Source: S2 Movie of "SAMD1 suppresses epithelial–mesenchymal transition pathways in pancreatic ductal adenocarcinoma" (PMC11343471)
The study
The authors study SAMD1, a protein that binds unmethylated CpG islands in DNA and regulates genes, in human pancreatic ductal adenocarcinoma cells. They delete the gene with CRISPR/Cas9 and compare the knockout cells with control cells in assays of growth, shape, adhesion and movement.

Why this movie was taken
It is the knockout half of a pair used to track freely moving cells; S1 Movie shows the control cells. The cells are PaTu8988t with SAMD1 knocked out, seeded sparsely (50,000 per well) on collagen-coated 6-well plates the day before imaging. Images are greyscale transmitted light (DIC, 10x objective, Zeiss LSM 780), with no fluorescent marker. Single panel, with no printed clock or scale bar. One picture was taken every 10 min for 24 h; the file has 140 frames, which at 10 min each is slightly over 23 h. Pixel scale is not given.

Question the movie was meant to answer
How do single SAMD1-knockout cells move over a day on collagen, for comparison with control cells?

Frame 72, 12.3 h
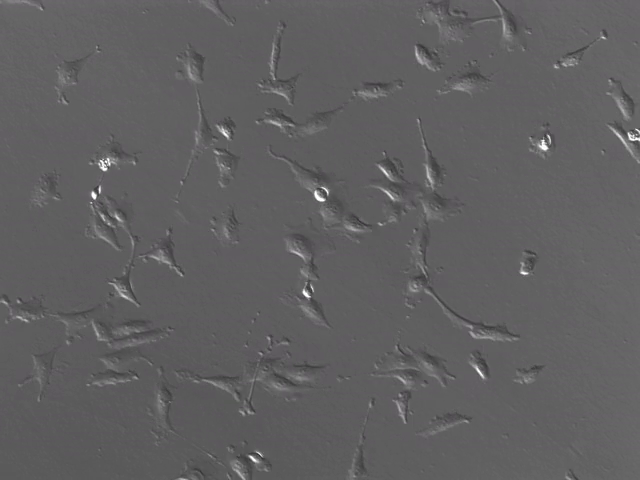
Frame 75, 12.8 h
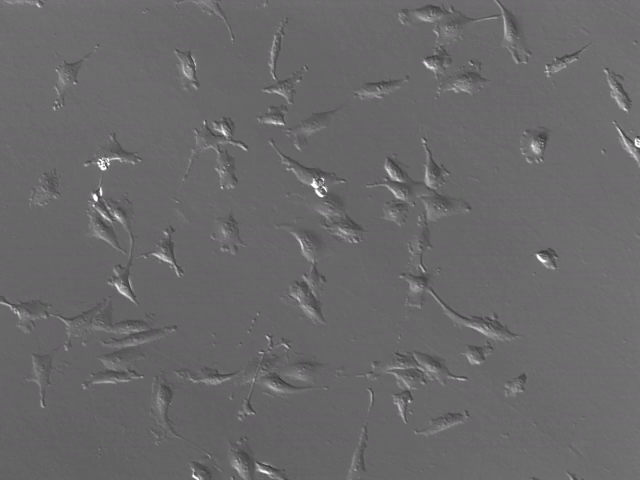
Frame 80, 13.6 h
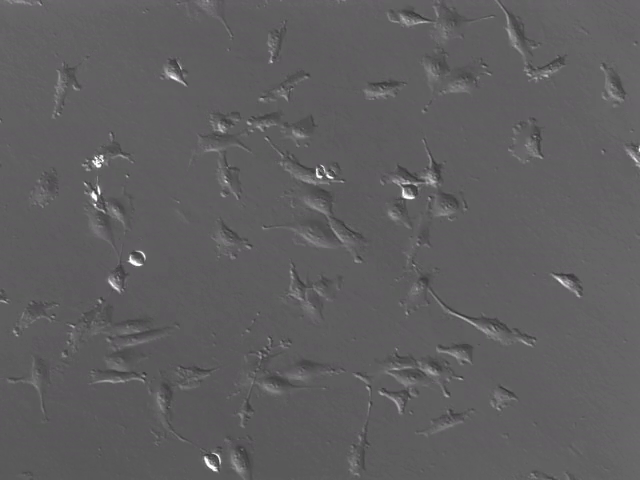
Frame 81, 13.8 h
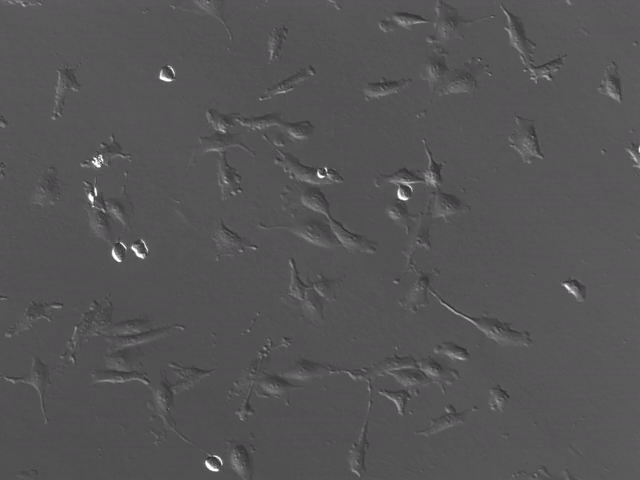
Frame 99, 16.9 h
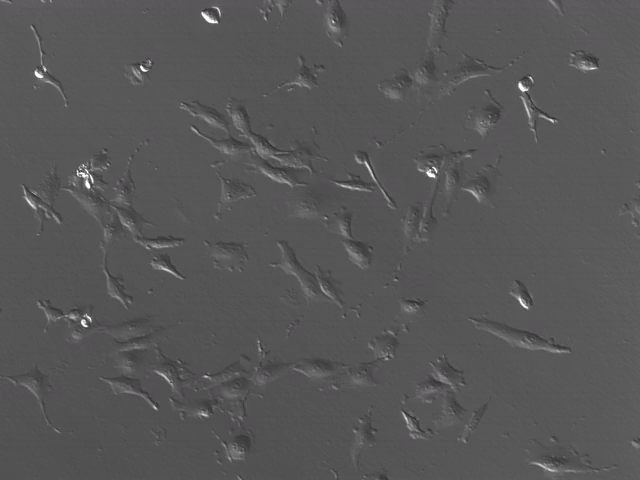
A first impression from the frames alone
A solitary cell travels a near-closed loop, then appears to retrace its own earlier path. Seen: after separating from its sister, the cell moves up and to the left from about 10.2 to 12.3 h. It then curves out to the right and back down by about 14.3-15.0 h. From about 15.7 to 17.8 h it seems to repeat the first leg, passing nearly the same places as at about 10.2-12.3 h. The notes record the loop but not the second pass. Established: some cells follow fibronectin, membrane trails or remodelled matrix laid down by themselves or others. Inference: the second pass may follow such a trail, or collagen the cell itself reorganised. Chance, and deflection by the spindle it touches at about 15.4-16.4 h, are real alternatives. Positions were judged by eye on contact sheets, for one cell.

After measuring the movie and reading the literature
A daughter cell twice re-walks its mother's path
In a day-long film of pancreatic cancer cells, one cell walked back along the curved path its mother had taken hours earlier, circled round, and then walked nearly the same stretch again; whether something left on the dish guided it is not known.

The first reader saw a lone SAMD1-knockout cell travel a loop and then seem to repeat its first leg. That is there, in one cell, and is tighter than described. Fixed marks move by no more than a pixel over frames 50-106, and the cell stays separate even beside the spindle cell it touches. After leaving its sister it moves left, then up, turns clockwise right and down, and closes the loop at about 14.7 h. It then follows its first leg for about sixteen frames at a mean separation of 2.9 px, with a body about 25 px wide, before going left where it had earlier gone right.

The more informative fact was not in the reader's account. The mother had walked the same corridor in the opposite direction in the first five hours. She went on to the lower right, rounded up, and the rounded cell slid back along her own path, within about 5 px until frame 47. One daughter continued up the mother's curve, looped, and took it again. Both passes lie on average about 4 px from the mother's path. The sister left the field without following it.

Cause is untested. No stain exists here, no trail shows in DIC, and the wider tests gave no support: turning toward visited ground is null, and 4 of 9 other knockout tracks and 3 of 7 control tracks exceed their rotated null. Those tests are weak, so they neither show nor exclude a general behaviour, and nothing links it to the knockout.

Is this one case chance? Unbiased walks never gave the own-path overlap in 4,000 runs, clockwise-biased ones in 0.15-0.33%, and none gave the overlap with the mother. Given each leg's start and heading the evidence is softer: 0.01-0.04 for pass 1 against the mother, 0.0002-0.004 for pass 2 against pass 1. The stretch after spindle contact is ordinary against the mother's path (0.16-0.43). All are uncorrected for choosing this lineage.

I lean to a lasting guide laid by the cells (0.45), over chance circling with deflection (0.35) and a fixed collagen feature (0.2).

The source paper uses these movies for mean speed only. Cells returning over their own footprints are established (PMC8257581), and so is respreading of daughters into the mother's footprint (PMC7614879). What may be new is joining the two, in one lineage. Testing needs many isolated divisions, with fibronectin and membrane labels, on fresh and used substrate.

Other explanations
1. Chance plus clockwise circling and deflection by neighbours (about 0.35). For: over one full revolution of clockwise turning; spindle contact at frames 90-96; on pass 1 a spindle and a small cell also lay just to the left at frames 60-64; the contact-free stretch is ordinary against the mother's path. Against: circling gives the own-path overlap in under 1% of runs and does not explain the mother's earlier passage. Selection from a crowded movie weakens these values.
2. A fixed substrate feature, such as a collagen streak or scratch (about 0.2). For: it would guide passes in both directions; faint diagonal striations cross the dish. Against: the path curves from west to north across the striations and no feature is seen on it. Not excluded.
3. Stage drift or tracking switch: excluded for the two daughter passes.
4. Flow moving the mitotic cell: unlikely; another rounded cell near (536,122) looks still over frames 56-66, but that is a later window and was judged by eye.

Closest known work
Nearest, PMC8257581 (opened): isolated MDCK cells on 1D and 2D substrates leave long-lived fibronectin/laminin footprints and are attracted to ground they visited. Same: a cell returning over its own path. Differs: epithelial cells, mostly mitomycin-treated, on patterned fibronectin, with statistics; here one PDAC knockout lineage on plain collagen, across a division.
PMC7614879 (opened): daughters respread along retraction fibres into the mother's footprint, and oncogenic Ras weakens this. Differs: one footprint just after division, not a path of several body lengths hours later.
PMC10431708 (abstract only): fibroblast membranous tracks guide cancer cells.
PMC8956187 (abstract only): single cells make self-reinforcing guidance cues by remodelling fibres.
PMC9091308 (abstract only): breast cells use hyaluronan/vesicle-rich trails.
Left as new: only the joining of the two opened results, a daughter re-walking her mother's migration path hours later, seen in 1 lineage.

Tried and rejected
Whole-image registration, because moving cells affect it; fixed marks were used. Automatic tracking failed at the spindle contact; frames 90-98 were placed by eye. Left/right turning toward visited ground: null and unable to find the known case. Rotated-track overlap: KO mean without the focal cell 0.18 vs 0.06, but only 4 of 9 tracks above null (the mother is one of the 9) and the excess came from two top-right tracks (0.85 and 0.67). One of these, frames 77-111, joins an earlier cell's route only for its later part and ends among neighbours; neither was verified by eye as a retrace, so neither is counted as a repeat. No trail in median background images.

